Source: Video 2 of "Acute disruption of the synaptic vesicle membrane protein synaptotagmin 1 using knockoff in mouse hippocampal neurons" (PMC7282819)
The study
The authors build a drug-controlled way to remove membrane proteins and apply it to synaptotagmin 1 (SYT1), a synaptic vesicle protein, to test its roles in neurotransmitter release. SYT1 carrying a protease and its cut site (S1-SELF) replaces the native protein in Syt1 knockout neurons; the inhibitor paritaprevir blocks cutting, and washing it out allows it.

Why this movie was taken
It is an example of optical recording of glutamate without stimulation. Cultured mouse hippocampal neurons expressing S1-SELF are filmed 6 h after inhibitor washout, with tetrodotoxin to block action potentials and 2 mM calcium, at 33-34 °C. The sensor iGluSnFR on the neuron surface brightens when it meets glutamate outside the cell. Single greyscale panel, one image plane; a walking average was subtracted, so grey level shows change in fluorescence, not resting brightness. The white arrow marks the measured region. Frames are 200 ms apart, over about 60 s; printed clock 0 to 59 s. Scale bar 5 µm.

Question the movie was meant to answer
Does the glutamate signal at the marked region change during the recording, and if so, when, how often and over what area?

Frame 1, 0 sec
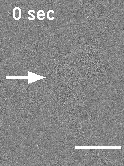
The glutamatergic synapses of these hippocampal neurons are at rest, with no detectable release at the marked region. Each presynaptic terminal holds vesicles loaded with glutamate, some docked and primed with partly assembled SNARE proteins. Normally an action potential opens calcium channels, and SYT1 on the vesicle binds the calcium and triggers fusion within about a millisecond. Here tetrodotoxin blocks action potentials, so what remains is spontaneous release, usually one vesicle at a time. In other work, SYT1 also restrains this release, and neurons lacking it show more frequent spontaneous fusion. Six hours after inhibitor washout, the protease should have cut much of the S1-SELF, so the recording probes how often vesicles fuse once SYT1 is disrupted; this frame cannot show how much remains.

iGluSnFR on the neuron surface should report a fusion as a brief, local brightening, ending as glutamate diffuses away and is taken up by transporters. Now the sensor shows only fine noise, with no compact bright spot beyond the arrow tip. The noise is coarser in a band running beside the arrow and toward the upper part of the field, probably because a sensor-rich neurite lies there, its steady fluorescence removed by the subtraction.

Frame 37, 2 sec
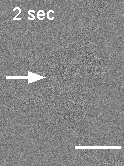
The terminal at the marked region releases glutamate once, and by 2 s it is quiet again. Late in the 1 s clock reading, iGluSnFR brightens in a compact patch under 1 µm wide, about 2 µm beyond the arrow tip. It stands clearly above the flicker there, is absent 0.2 s earlier and is gone 0.2 s later, when the site dips slightly below baseline because the event has raised the subtracted average.

That size and brevity fit spontaneous fusion of a single vesicle: the glutamate leaves the cleft in milliseconds by diffusion and is then taken up by transporters, while the sensor signal fades somewhat later as glutamate unbinds. With tetrodotoxin present, an action potential is an unlikely trigger. The patch is modest in strength, perhaps because the vesicle held little glutamate or little of it reached sensor in this plane; a later brightening at the same place would strengthen the case for a release site there. One event cannot show whether losing SYT1 has raised the spontaneous fusion rate.

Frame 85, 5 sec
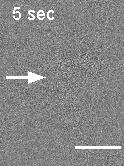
A different terminal releases glutamate, while the marked one stays quiet from 2 to 5 s. In the 4 s reading iGluSnFR brightens in a patch about 1.5 µm across, between 5 and 6 µm from the arrow tip in the probably sensor-rich zone. It stands well above the flicker, is weaker 0.2 s later and is then gone. About 1 s before, in the 3 s reading, a fainter brightening appeared at the same spot, within about 0.2 µm, and faded over a similar time, so this terminal probably released twice.

The marked site does not brighten with it. That is expected if tetrodotoxin prevents action potentials from driving terminals together, leaving each vesicle to cross its fusion barrier by chance. In other hippocampal cultures a synapse releases spontaneously only about once or twice per 100 s (PMC9129874), so a few quiet seconds at the marked terminal mean little. Two releases 1 s apart at its neighbour is a short interval by that measure, but chance can produce it, and one pair cannot show that losing SYT1 has raised the rate.

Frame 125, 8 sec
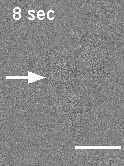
The terminal at the marked region shows no secure glutamate release from 5 to 8 s, though it may have released weakly at the end. Early in the 8 s reading iGluSnFR lightens over a diffuse patch a little over 1 µm wide, nearly 2 µm beyond the arrow tip, close to the 1 s release site. It exceeds most of the flicker, but it is weaker than the 1 s event, its outline is loose, and the site does not dip below baseline afterwards as it should once an event enters the subtracted average. It therefore remains a candidate. The slight changes near the tip in the 7 s reading, first lighter and then darker, look like noise.

The coarser noise keeps returning in the same zones, which supports a sensor-rich neurite there, since brighter resting fluorescence fluctuates more. The near silence fits random, infrequent spontaneous fusion. It does not show that SYT1 is still restraining the vesicles, because one synapse over 8 s is too small a sample to estimate a rate.

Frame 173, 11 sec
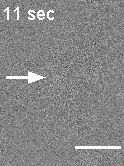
The terminal at the marked region still shows no secure glutamate release from 8 to 11 s. In the current frame iGluSnFR is slightly lighter just over 1 µm beyond the arrow tip, somewhat short of the 1 s release site. The lightening is a little above the usual flicker but weak, so it remains a candidate.

Early in the 11 s reading, the sensor lightens faintly about 5 µm from the tip, along the noisy, probably sensor-rich zone, and the patch is gone by the current frame. A vesicle fusing at another synapse could do this, but the patch is loose and grainy rather than a compact peak, so noise is the likelier explanation.

The lack of any broad or synchronized brightening fits tetrodotoxin keeping action potentials from driving many terminals together. Fusion at this synapse is either infrequent or often too weak to detect here; neither possibility reveals how much S1-SELF remains intact.

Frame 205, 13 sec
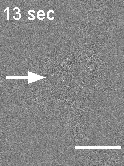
The terminal at the marked region still shows no secure glutamate release between 11 and 13 s. In the current frame iGluSnFR has a bright speck about 2 µm beyond the arrow tip, close to where the terminal released at 1 s, but it is only about 0.2 µm across. Glutamate from a fused vesicle would spread over the nearby membrane, and optical blur would widen the signal further, so a speck this small is probably noise; similar specks appear away from the noisy zone. A looser lightening about 3 µm from the tip is mixed with dark grains and is no more convincing.

Primed vesicles can still fuse without SYT1: in other work, calcium sensors such as Doc2 support part of spontaneous release, and some fusion needs no calcium sensor. The silence therefore probably reflects the low chance of fusion at one synapse in any given second, or events too weak to detect, rather than an inability to release.

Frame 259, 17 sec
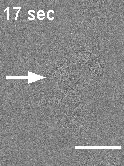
The terminal at the marked region still shows no detectable glutamate release from 13 to 17 s. The bright speck seen at 13 s is gone by the 14 s reading, with no fading patch in its place, which supports the reading of noise. Early in the 14 s reading iGluSnFR lightens briefly nearly 4 µm from the arrow tip; this could be a weak release at another synapse along the sensor-rich neurite, but it only just exceeds the flicker. The slight lightening about 2 µm from the tip at 17 s stays within it.

A neuron's electrically recorded spontaneous events sum the output of hundreds or more synapses, so even a several-fold rise after SYT1 loss could leave any one terminal silent for many seconds: most primed vesicles still face an energy barrier to fusion. The silence is therefore compatible with SYT1 being either intact or cut. A weak release could also have gone unseen, because a small signal sinks into the sensor's noise.

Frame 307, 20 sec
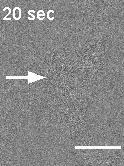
The terminal at the marked region releases glutamate again, in the strongest event so far. Early in the 19 s reading, iGluSnFR brightens in a compact patch about 1.3 µm wide, centred nearly 2 µm beyond the arrow tip, well above the flicker and with no matching rise elsewhere. The patch is absent 0.2 s earlier and gone 0.2 s later. The site then stays slightly below baseline for most of a second, because the event has raised the subtracted average.

With tetrodotoxin present, this is most likely a vesicle fusing spontaneously: its SNAREs complete zippering without an action potential, and glutamate spills from the cleft onto nearby sensor. The patch is wider than a typical active zone, as diffusion and optical blur would make it. Near-simultaneous fusion of several vesicles cannot be excluded.

The position matches the 1 s release to within about half a micrometre, which points to one active synapse. Two releases about 17 s apart are too few to show whether cutting SYT1 raised the rate.

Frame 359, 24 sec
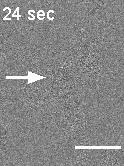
The terminal at the marked region returns to rest after its 19 s release, with no further event between 20 and 24 s. iGluSnFR stays within its usual flicker there, so glutamate from that event has been cleared and the terminal has not entered a detectable burst. In the current frame a bright speck lies about 2 µm from the arrow tip, to one side of the release site. It is only about 0.3 µm across and sits beside dark grains, so it is probably noise; a fading patch next would argue otherwise.

The pause need not mean exhaustion. A hippocampal terminal typically holds several primed vesicles, so losing one leaves others able to fuse, and an emptied site can usually be refilled within seconds. If each vesicle fuses independently, a few silent seconds after a release are expected by chance, whether or not SYT1 loss has raised the rate.

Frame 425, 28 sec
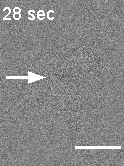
The same terminal releases glutamate again, and probably twice in quick succession. Early in the 27 s reading, iGluSnFR brightens in a compact patch about 1.5 µm wide, centred some 2 µm beyond the arrow tip, brightest in the middle and fading outward; it is absent 0.2 s earlier and gone 0.2 s later. Late in the same reading, about 0.8 s after the first, a dimmer patch appears at the same place. The first event had raised the subtracted average, so the second was probably nearer to it in strength than it looks. The site then dips clearly below baseline in the 28 s reading, as two events entering that average would cause.

No comparable rise appears elsewhere, so this is local release, not synchronized network firing. The match in place with the 1 s and 19 s events points to one active synapse. A second fusion within a second suggests that more than one vesicle was ready, as a refilled site would usually need longer, although the movie cannot exclude fast refilling.

Three secure releases and one probable in 28 s is frequent for one terminal; other cultures report about one or two per 100 s (PMC9129874). Lost SYT1 restraint would fit, but without a control, and at a site probably chosen for its activity, this cannot demonstrate it.

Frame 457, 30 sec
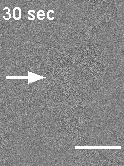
The terminal at the marked region is quiet again from 28 to 30 s. iGluSnFR recovers from the dip that followed the paired brightening in the 27 s reading and then stays within its flicker. In the current frame it is slightly lighter about 2 µm beyond the arrow tip, where the earlier events were centred, but this is diffuse, grainy and no stronger than the fluctuations of the sensor-rich zone nearby, so it is probably noise.

The pair of fusions did not grow into a sustained burst. That fits vesicles fusing independently, with close pairs arising now and then by chance. A brief local rise in calcium inside the terminal could instead have raised the chance of fusion for a moment, since calcium sensors other than SYT1 should remain; the movie does not report calcium and cannot separate the two.

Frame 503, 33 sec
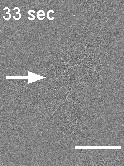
The terminal at the marked region shows no detectable glutamate release from 30 to 33 s. The faint 30 s lightening did not grow into a compact peak and is lost in the flicker at once, which supports noise.

In the current frame iGluSnFR lightens in thin, broken streaks across the probably sensor-rich zone, without the central peak and outward fading of the 19 s and 27 s events, so this is more likely noise than glutamate spreading from a synapse.

About 6 s have now passed since the last release. The terminal's intervals so far, about 17 s, 8 s and probably under 1 s, differ widely, as they should if each primed vesicle crosses its fusion barrier by chance. They are still too few to exclude brief spells of raised release probability, or to say whether SYT1 loss shortened the wait.

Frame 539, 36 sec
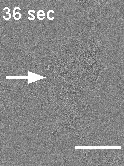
The terminal at the marked region stays without detectable glutamate release from 33 to 36 s. iGluSnFR remains within its flicker where the 19 s and 27 s events were centred, and the broken streaks at 33 s are gone by the 34 s reading, which supports noise. In the current frame the sensor is slightly lighter in a small, grainy patch near the arrow tip, but it lies off the release site and lacks a compact peak. A looser lightening about 5 µm from the tip, in the sensor-rich zone, is no more convincing.

The terminal has now been quiet for about 8 s, well within the 17 s that separated its first two releases. That is the kind of variation expected from chance fusion of primed vesicles, and the wait is too short to suggest that the terminal has run out of them.

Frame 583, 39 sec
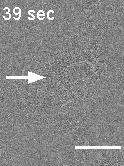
The terminal at the marked region shows no detectable glutamate release from 36 to 39 s. iGluSnFR stays within its flicker where the 19 s and 27 s events were centred, and the small patch near the tip at 36 s faded without becoming a compact peak.

In the current frame the sensor lightens in a loose streak about 5 µm from the tip, in the probably sensor-rich zone. A vesicle fusing at another synapse could do this, but the streak lacks a central peak, so noise is likelier. A lone bright speck about 4 µm from the tip is too small for glutamate spread and optical blur.

The terminal has now been quiet for about 11 s. Its three or four releases in 39 s average roughly one per 10-13 s; at that rate, random fusion would leave an 11 s gap about a third to two fifths of the time. The silence therefore requires neither vesicle depletion nor any change in how firmly fusion is restrained.

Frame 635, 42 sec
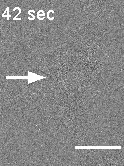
A more distant terminal releases glutamate, while the marked one stays quiet from 39 to 42 s. In the 40 s reading iGluSnFR brightens for about 0.2 s over a patch just over 1 µm wide, nearly 8 µm from the arrow tip, toward the far end of the probably sensor-rich neurite. The spot is at baseline just before and dips below it just after, as the subtracted average would make it do after a real event. It lies several micrometres from the neighbour that released at 4 s, so it is probably a separate synapse.

The marked site does not brighten with it, again as expected if synapses fuse vesicles independently under tetrodotoxin. The marked terminal has now been quiet for about 15 s. The faint lightening there in the current frame is grainy, has no central peak and is no stronger than the flicker. The streak and the lone speck at 39 s left no fading patch, which supports noise.

More than one terminal along this stretch can therefore release without action potentials, each at its own times. That fits residual calcium sensors or sensor-free fusion still working at several synapses, but the movie cannot tell which, nor how much SYT1 remains at each.

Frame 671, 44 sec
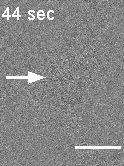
The terminal at the marked region shows no detectable glutamate release from 42 to 44 s, about 17 s after its last one. The faint lightening at 42 s did not grow into a compact peak, so it was probably noise. During the 43 s reading, iGluSnFR even looks slightly darker near the release site, with a lone bright speck under 1 µm from the arrow tip. The darkening is within the usual flicker, and the speck is too small for spreading glutamate and leaves no fading patch.

Losing SYT1 would not leave the primed vesicles wholly unrestrained, because the membranes themselves resist merging. Whether complexin adds a second clamp is disputed: some studies find that it holds partly zippered SNAREs, but lowering it in mammalian neurons did not raise spontaneous release, which pointed to SYT1 as the main clamp (PMC6733930). The remaining barriers probably keep fusion at a single terminal infrequent even when SYT1 is cut. This quiet stretch is consistent with that, but the movie cannot show which restraints are acting.

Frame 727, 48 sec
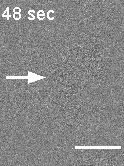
The terminal at the marked region shows no detectable glutamate release from 44 to 48 s, about 21 s after its last one. The slight lightening about 2 µm beyond the arrow tip early in the 46 s reading is grainy and no stronger than iGluSnFR's ordinary flicker there, so it is best read as noise. The lone bright speck nearby at 45 s is too small for spreading glutamate.

In other work, SYT1 also helps vesicles dock and prime at the active zone, so cutting it could leave fewer vesicles ready to fuse while making each less restrained. In mature cultured hippocampal neurons lacking SYT1, the primed pool fell by about half while the spontaneous rate per primed vesicle rose at least twofold (PMC8985867). The rate at one terminal would reflect both effects, and acute loss may differ from lifelong absence. Even at a constant rate, three or four releases in 48 s leave a gap of this length unremarkable.

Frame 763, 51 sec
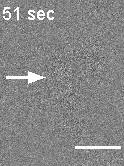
The terminal at the marked region shows no secure glutamate release from 48 to 51 s, about 23 s after its last one, though a weak release may have occurred nearby. Late in the 50 s reading, iGluSnFR lightens for about 0.2 s over roughly 1.2 µm, nearly 3 µm from the arrow tip and about 1.5 µm to one side of the site that released at 19 s and 27 s. It slightly exceeds the flicker, but it is grainy and fainter than those events, so it remains a candidate, and its position suggests a neighbouring synapse rather than the marked one. The faint lightening at the marked site in the current frame stays within the flicker. Two bright specks nearby at 49 s vanished without a fading patch, as noise would.

If the brief lightening is real, its weakness could reflect a vesicle holding less glutamate, or glutamate reaching few sensor molecules in this focal plane. Vesicle volume and transmitter filling vary within a terminal, so single fusions need not look alike, and counting only strong peaks may underestimate release here.

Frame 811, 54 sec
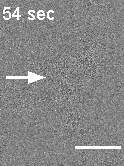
The terminal at the marked region shows no secure glutamate release from 51 to 54 s, about 26 s after its last one. Late in the 52 s reading iGluSnFR lightens for about 0.2 s in a loose patch roughly 2 µm across, centred about 2.5-3 µm from the arrow tip. It lies more than 1 µm to one side of the release site, close to the faint 50 s patch, and is gone by 53 s. Two weak brightenings at nearly the same place could mean a neighbouring synapse with small signals, but this patch lacks a clear central peak and lies in the noisy, sensor-rich zone, so it stays a candidate.

In other work, SYT1 also supports retrieval of vesicle membrane after fusion, so its loss could slow recycling. That is unlikely to explain this quiet stretch: a hippocampal terminal usually holds a hundred or more vesicles, and a few detected fusions would barely dent that supply. Chance remains sufficient, because three or four releases in 54 s would leave a wait this long roughly a fifth to a seventh of the time.

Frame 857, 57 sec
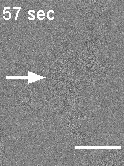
The terminal at the marked region ends about 27 s of silence by releasing glutamate twice, just over 1 s apart. Early in the 55 s reading, iGluSnFR brightens in a compact patch about 1.5 µm wide, nearly 2 µm beyond the arrow tip, where the 19 s and 27 s events were centred. It is absent 0.2 s earlier, still visible but dimmer 0.2 s later, and then gives way to a dip below baseline as the event enters the subtracted average. In the 56 s reading the same place brightens again for about 0.4 s, in a patch of similar width and nearly the same strength, and a second dip follows. The site is back at baseline by 57 s.

With no matching rise elsewhere, these are most likely two spontaneous fusions, each probably of one vesicle. The first decayed before the second rose, so this is not one prolonged release. The terminal therefore still had several fusion-ready vesicles, which argues against depletion as the cause of the long silence.

Together with the probable pair in the 27 s reading, this hints that releases here come in close pairs, as a brief rise in local calcium might produce. Random fusion can also give such clustering in so few events, and without a control neither the pairing nor the rate can be assigned to SYT1 loss.

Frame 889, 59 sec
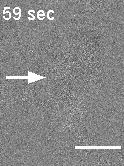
A different terminal releases glutamate as the recording ends, while the marked one stays quiet. Early in the 59 s reading, iGluSnFR brightens over a patch about 1.5-2 µm across, between 6 and 7 µm from the arrow tip along the probably sensor-rich neurite. It stands far above the flicker, is gone 0.2 s later, and leaves a dip below baseline in the current frame. It lies about 1.5 µm from the spot that released in the 40 s reading, so the two may be neighbouring synapses or one. The marked site does not brighten with it, as expected if separate synapses fuse vesicles independently under tetrodotoxin. In the current frame a clear lightening, elongated over about 2 µm, also appears about 5 µm away on the other side of the arrow; it is probably a further release, although no later frame can test it.

The marked terminal therefore made five secure releases, in the 1, 19, 27, 55 and 56 s readings, and probably a sixth late in the 27 s reading, each lasting 0.2-0.4 s. Other hippocampal cultures report about one or two spontaneous releases per synapse per 100 s (PMC9129874), so five or six in a minute is frequent. That is the direction expected if cutting SYT1 removes its restraint, but the site was probably chosen for its activity, and attributing the rate to SYT1 loss needs many synapses and inhibitor-treated controls.

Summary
Each presynaptic terminal of these neurons holds primed, glutamate-filled vesicles. Action potentials normally trigger fusion through calcium-bound SYT1; here tetrodotoxin blocks them, leaving spontaneous fusion. In other work SYT1 also restrains this fusion, so cutting S1-SELF should make it more frequent. iGluSnFR brightens as glutamate escapes the cleft and fades as it is cleared and unbinds.

The terminal at the marked region was mostly silent, as in the frames at 0, 13 and 44 s. It released glutamate securely in the 1, 19, 27, 55 and 56 s readings, about 2 µm beyond the arrow tip, and probably once more late in the 27 s reading. Each signal lasted 0.2-0.4 s and was usually followed by a dip caused by the average subtraction. A weaker brightening there at 8 s remains a candidate. Other terminals along the probably sensor-rich neurite released on their own: one at 4 s (and probably at 3 s), and one or two farther out at 40 and 59 s; another probably released in the last frame. Local, unsynchronized signals fit single vesicles fusing by chance, without network firing.

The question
Yes, the glutamate signal at the marked region changes. It rises late in the 1 s reading, early in the 19 s and 27 s readings, probably again late in the 27 s reading, and in the 55 and 56 s readings. That is five or six times in 60 s, about once per 10-12 s, with gaps of about 17, 8, 1, 27 and 1 s. The clear rises cover about 1.3-1.5 µm, or about 1 µm at half height; the 1 s event is smaller. The site is at baseline within 0.2 s before each rise, apart from dips left by the subtraction, and the rise has ended 0.2-0.4 s later.

The movie answers when and over what area clearly, but how often only as a minimum, because weak events sink into noise and the subtraction lowers a second event that follows soon after a first. Without inhibitor-treated controls and many synapses, it cannot show that SYT1 loss changed the rate.

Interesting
1. The marked terminal released five or six times in a minute, against about one or two per 100 s reported for other hippocampal synapses (PMC9129874), while nearby sites gave only one or two each. Lost SYT1 restraint could explain it, and terminals may differ in primed vesicles or remaining SYT1. Confidence is low, since the site was probably chosen for activity. Test: map event rates across all terminals with and without inhibitor, then stain them for SYT1 and active-zone proteins.

2. Releases at the marked site came in close pairs (the 27 s reading, and 55 and 56 s), and the neighbour at 3-4 s may have done the same. A brief rise in calcium inside the terminal could raise the chance of fusion for about a second. Confidence is low: six events placed at random would give two such short gaps about one time in eight. Test: collect intervals from many terminals without average subtraction, compare them with an exponential distribution, and repeat with presynaptic calcium channels blocked or calcium chelated.

3. Weak brightenings appeared at or near the release site (8 and 11 s) and twice about 1.5 µm to one side of it (50 and 52 s). They could be poorly filled vesicles, release far from the sensor, or a second, weaker synapse. Confidence is low; noise could explain them too. Test: compare their frequency with matched sensor-rich membrane lacking a terminal, image faster, and block vesicular glutamate loading with bafilomycin.

